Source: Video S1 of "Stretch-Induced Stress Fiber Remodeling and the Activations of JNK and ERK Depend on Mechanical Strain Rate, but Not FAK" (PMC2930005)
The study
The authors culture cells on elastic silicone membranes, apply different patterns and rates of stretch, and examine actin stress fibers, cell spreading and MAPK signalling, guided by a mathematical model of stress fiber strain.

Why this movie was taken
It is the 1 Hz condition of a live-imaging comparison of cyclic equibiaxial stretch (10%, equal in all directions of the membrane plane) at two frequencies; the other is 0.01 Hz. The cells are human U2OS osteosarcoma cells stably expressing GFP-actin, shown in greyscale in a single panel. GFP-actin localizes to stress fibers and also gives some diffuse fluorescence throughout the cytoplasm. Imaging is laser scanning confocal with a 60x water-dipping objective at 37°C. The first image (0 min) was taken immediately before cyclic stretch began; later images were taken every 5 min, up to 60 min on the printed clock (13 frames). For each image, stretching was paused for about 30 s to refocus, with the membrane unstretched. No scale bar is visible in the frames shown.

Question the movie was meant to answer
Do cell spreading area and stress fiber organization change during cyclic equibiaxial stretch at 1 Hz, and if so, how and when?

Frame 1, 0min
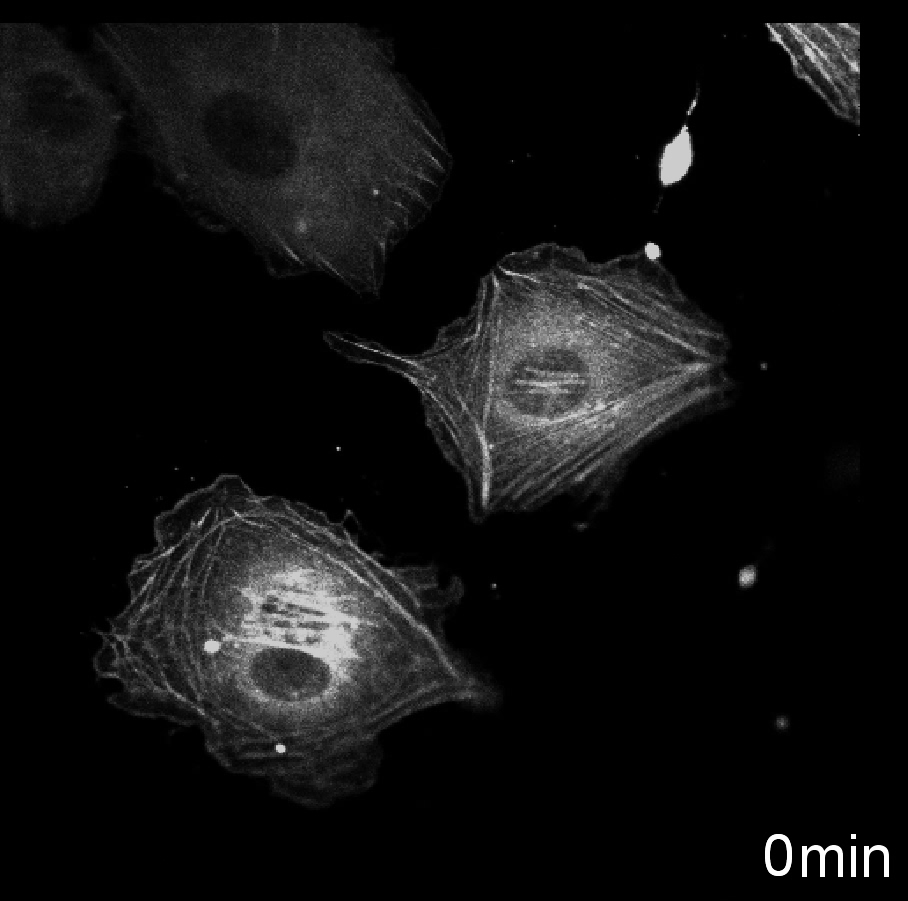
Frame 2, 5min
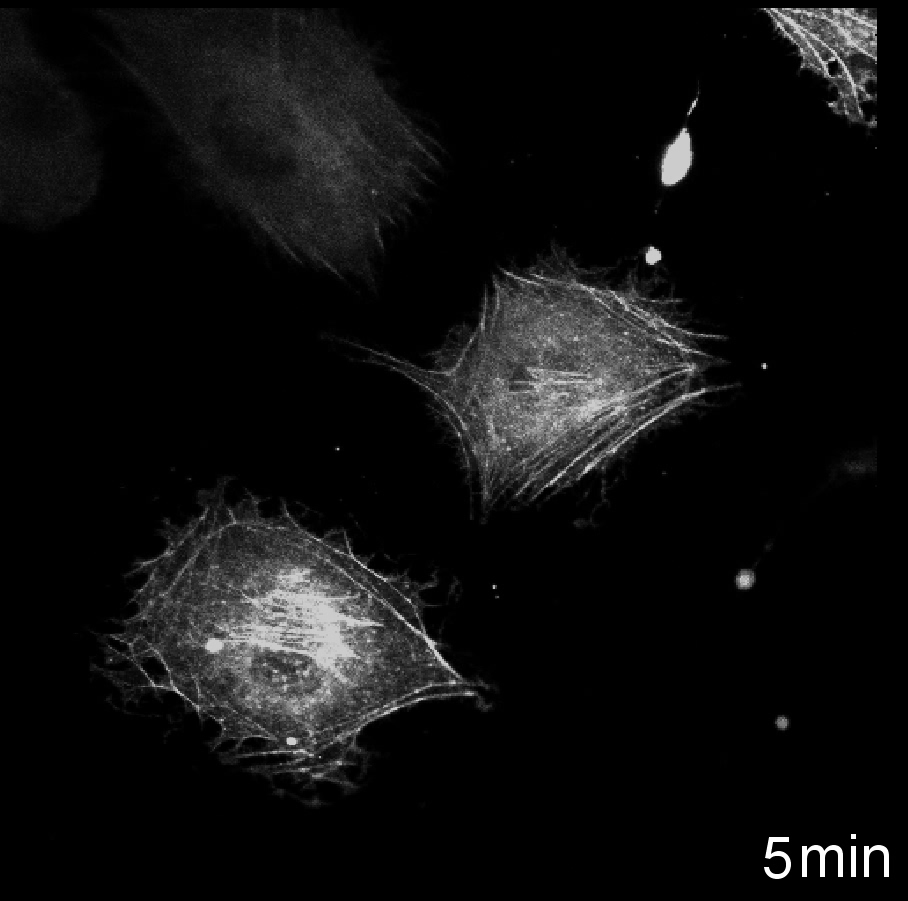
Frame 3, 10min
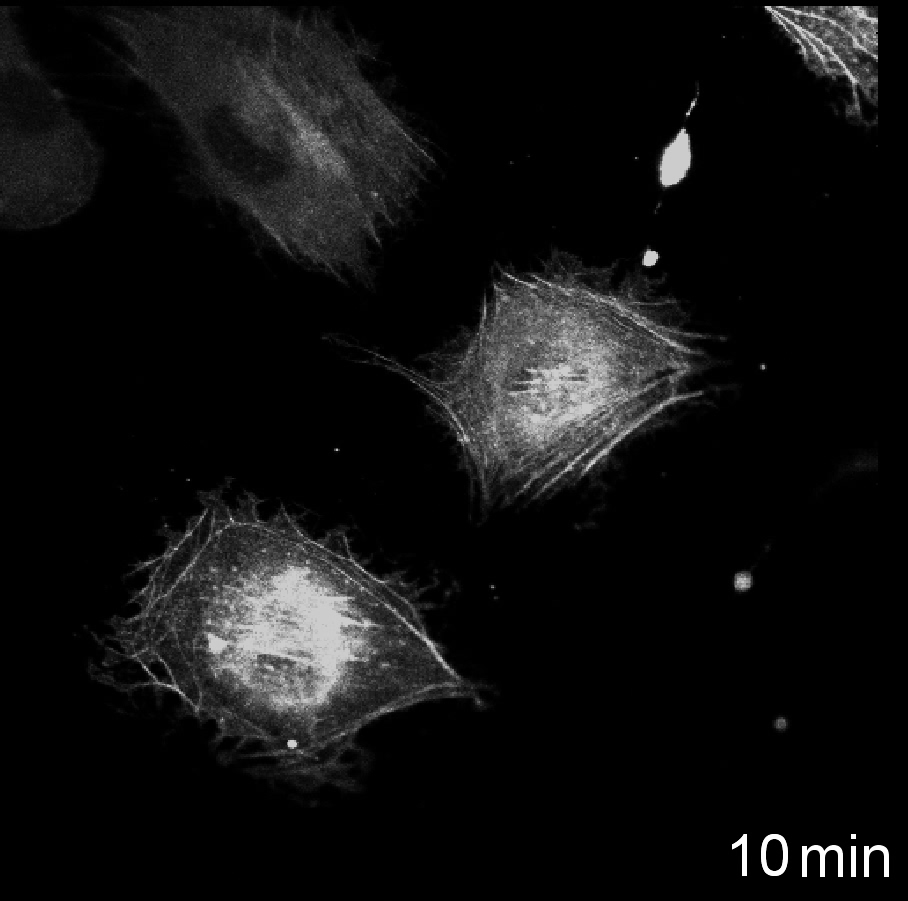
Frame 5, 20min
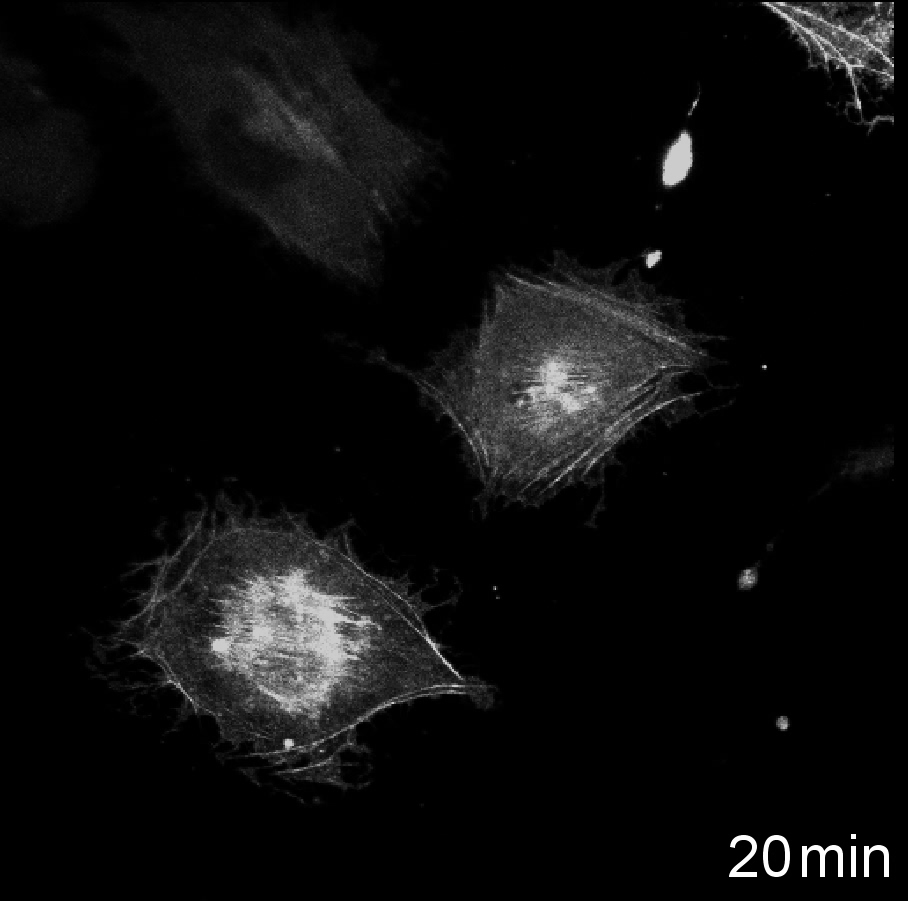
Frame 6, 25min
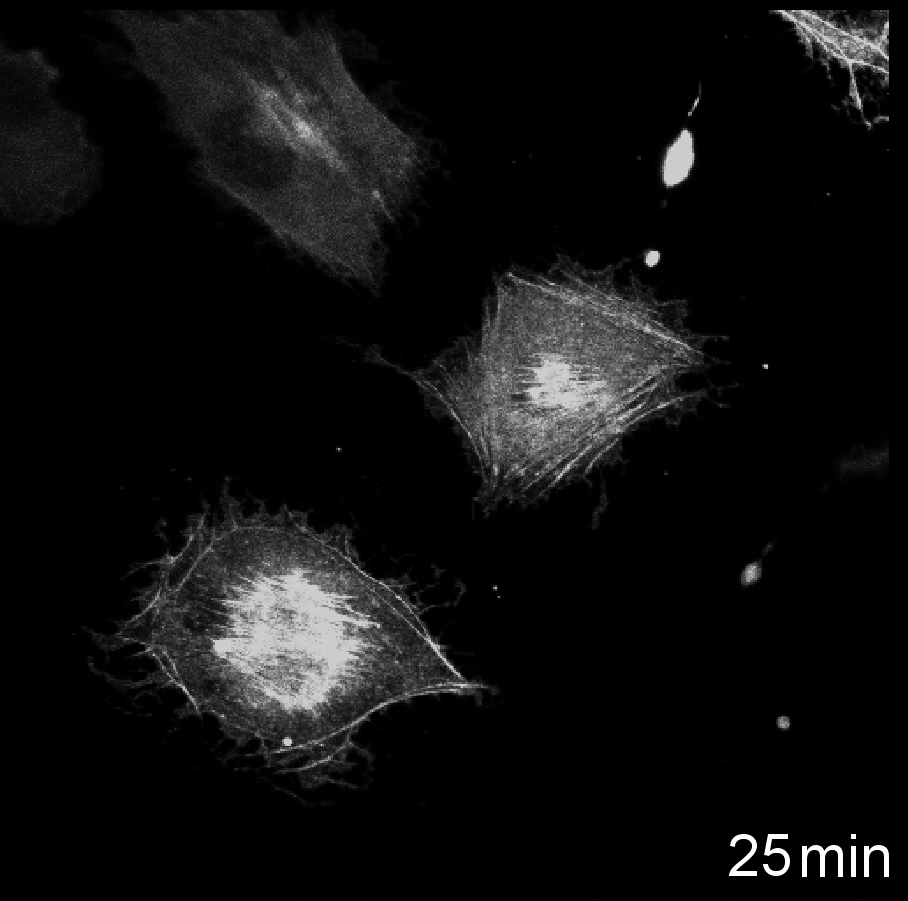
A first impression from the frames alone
GFP-actin progressively covers a nucleus that began uncovered, then persists as a fibrous shroud. Seen: at 0 min a dark oval nucleus lies clear of the coarse fibers. At 5 min puncta and some fibers appear over it. At 10 and 15 min it is only partly visible, and by 20-25 min it is nearly hidden under bright streaked actin that stays to 60 min. Known: force can trigger perinuclear actin assembly, and apical actin cap fibers load the nucleus. Inference: the gradual, directional coverage, starting from the region already rich in fibers, looks more like spreading or sliding of an existing fiber layer, or sustained assembly, than a brief calcium-type burst. It coincides with loss of peripheral lamella, so actin may be shifting from edge to nucleus as mechanical protection. A rising focal plane relative to a rounding cell is the main rival.

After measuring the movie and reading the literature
Stretched cell builds lasting actin over its nucleus
In one cell rhythmically stretched once per second in all directions, streaked actin signal steadily covered a bare nucleus over an hour; two of its three neighbours with a visible nucleus showed a weaker or sideways version, and the third did not.

What cannot be settled comes first: there is one optical section per time point, refocused by hand, no nuclear marker, a clipped display, one 1 Hz field and no unstretched movie. Cause and mechanism are untested.

What is seen: at 0 min the lower cell has a clear dark nucleus beneath a patch of thick bundles. During stretch that nucleus fills with streaked GFP-actin signal. Its mean grey rises from 56 to 96 at 5 min, 154 at 25 and 195 at 60, close to the ceiling of 204. Even without the first frame the trend holds, raw and against the cell's own periphery (rho 0.96 and 0.95), though it is weaker against a neighbour's cytoplasm (0.65). The observation is confirmed.

The count is modest. Of four cells with a visible nucleus, one shows sustained covering. The centre cell rises to 20 min, then shows no trend. The upper-left cell forms a bundle beside a still visible nucleus. The far-left nucleus stays uncovered by eye. The single 0.01 Hz cell stays bare, and none of six successfully tracked step or release cells is covered.

The first reader's mechanism fares less well. No front sweeps from the upper fibres; the nucleus brightens throughout by 5 min. Edge-to-nucleus transfer fits the first 10 min of summed signal, but inward retraction in one clipped plane could give the same, and retraction is mostly over by 5 min while covering continues. Protection has no test. A single short calcium burst does not fit an hour.

Focus or thickening remains the serious rival, at about one in three. Every measured nucleus loses contrast at the first post-stretch frame. Sharpness measured away from the centre nucleus leans against the finding without reaching significance (rho -0.51, p 0.08), while sharpness at the lower cell's edge shows no link (0.08). Blurring the first frame cannot produce the covering, but blur does not imitate a shift to another plane.

The source paper plots area only and reports no obvious rise in fibre turnover; Fig 3A,B shows the first step without remark. The nearest paper opened, PMC12850466, reports cyclic-stretch perinuclear F-actin within minutes; PMC7596055 reports stable cap fibres after 2 h. What is left as new is a live, hour-long, cell-variable example under equibiaxial stretch: a plausible but ordinary case of a known response.

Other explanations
1) Change of optical section, or thickening/rounding of the retracted cell: about 0.35 as the main cause, and likely part of the 0->5 min step, when every measured nucleus loses contrast together and area falls. Against: the lower-cell rise goes on while area is nearly constant (67.8k px at 5 min, 60.9k at 60), frames with similar lower-edge sharpness (0.259 at 0 min, 0.246 at 55) have nuclear means 56 and 187, and the upper-left nucleus stays visible. Not excluded without z-stacks.
2) Sliding of the existing fibre layer: about 0.05; no advancing edge.
3) Transfer of edge actin to the nucleus: a possible contributor, about 0.1 as the full account. Over 0-10 min core +0.50M and outer -0.54M grey, total within 1%, but this is one clipped plane of a cell pulling inward; totals fall later. Core share rises 0.47 -> 0.60 by 15 min, then slowly to 0.65 at 55 and 0.61 at 60.
4) One brief calcium/INF2 reset: does not fit an hour (known bursts last minutes). Repeated resets at 5-min sampling are not excluded.
5) Pure gain or bleaching: does not explain it, since internal ratios also rise.

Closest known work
Nearest: PMC12850466 (opened): brief cyclic stretch of dermal fibroblasts raises perinuclear F-actin over the DAPI area and its rim, with more and thicker fibres at basal to apical planes, peak at 7 min, ER-calcium and exportin-6 dependent. Same: cyclic stretch, minutes, fibres at the nucleus. Differs: fixed phalloidin populations, about 15 min. Left as new: one live cell with signal over the nucleus rising for 60 min under equibiaxial 1 Hz stretch.
PMC7596055 (opened): 2 h uniaxial cyclic stretch of A549, perinuclear cap fibres up 16-20-fold, slow and stable. Same: lasting cap build-up. Differs: uniaxial, 0.3 Hz, fixed cells.
PMC10646259 (opened): stretch raises cells with an actin cap from about 80% to about 100%.
PMC4348627 (opened): cap versus basal fibre orientation under uniaxial strain.
PMC5140269 (opened): shear or calcium gives a transient perinuclear actin ring with cortical loss.
PMC12868199 (opened): force-induced rim, 1-5 min in some cells.
PMC4443368 (Shao 2015): could not be opened; known through citing papers only.

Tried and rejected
Tracking of the upper-left nucleus drifted off it twice; a bounded search and fixed disc were used instead. The a check upper-left nuclear disc gave 0.33 -> 0.6-0.76 and overlaps the bundle, so it is not used. A centre-cell sharpness measure correlated -0.91 with the centre nucleus and -0.57 (p 0.04) with its ratio, apparently against the finding; that box contained the bright nucleus, and excluding it gave -0.37 and -0.28, not significant. The same correction made the lower-cell link stronger, -0.51 (p 0.08), and this is counted against. Bead size was useless for focus; a check debris boxes were partly misplaced. One Video S3 track ran off frame. Sliding-edge model found no support. The earlier claim that all neighbours gain nuclear actin was dropped after looking at the far-left cell.

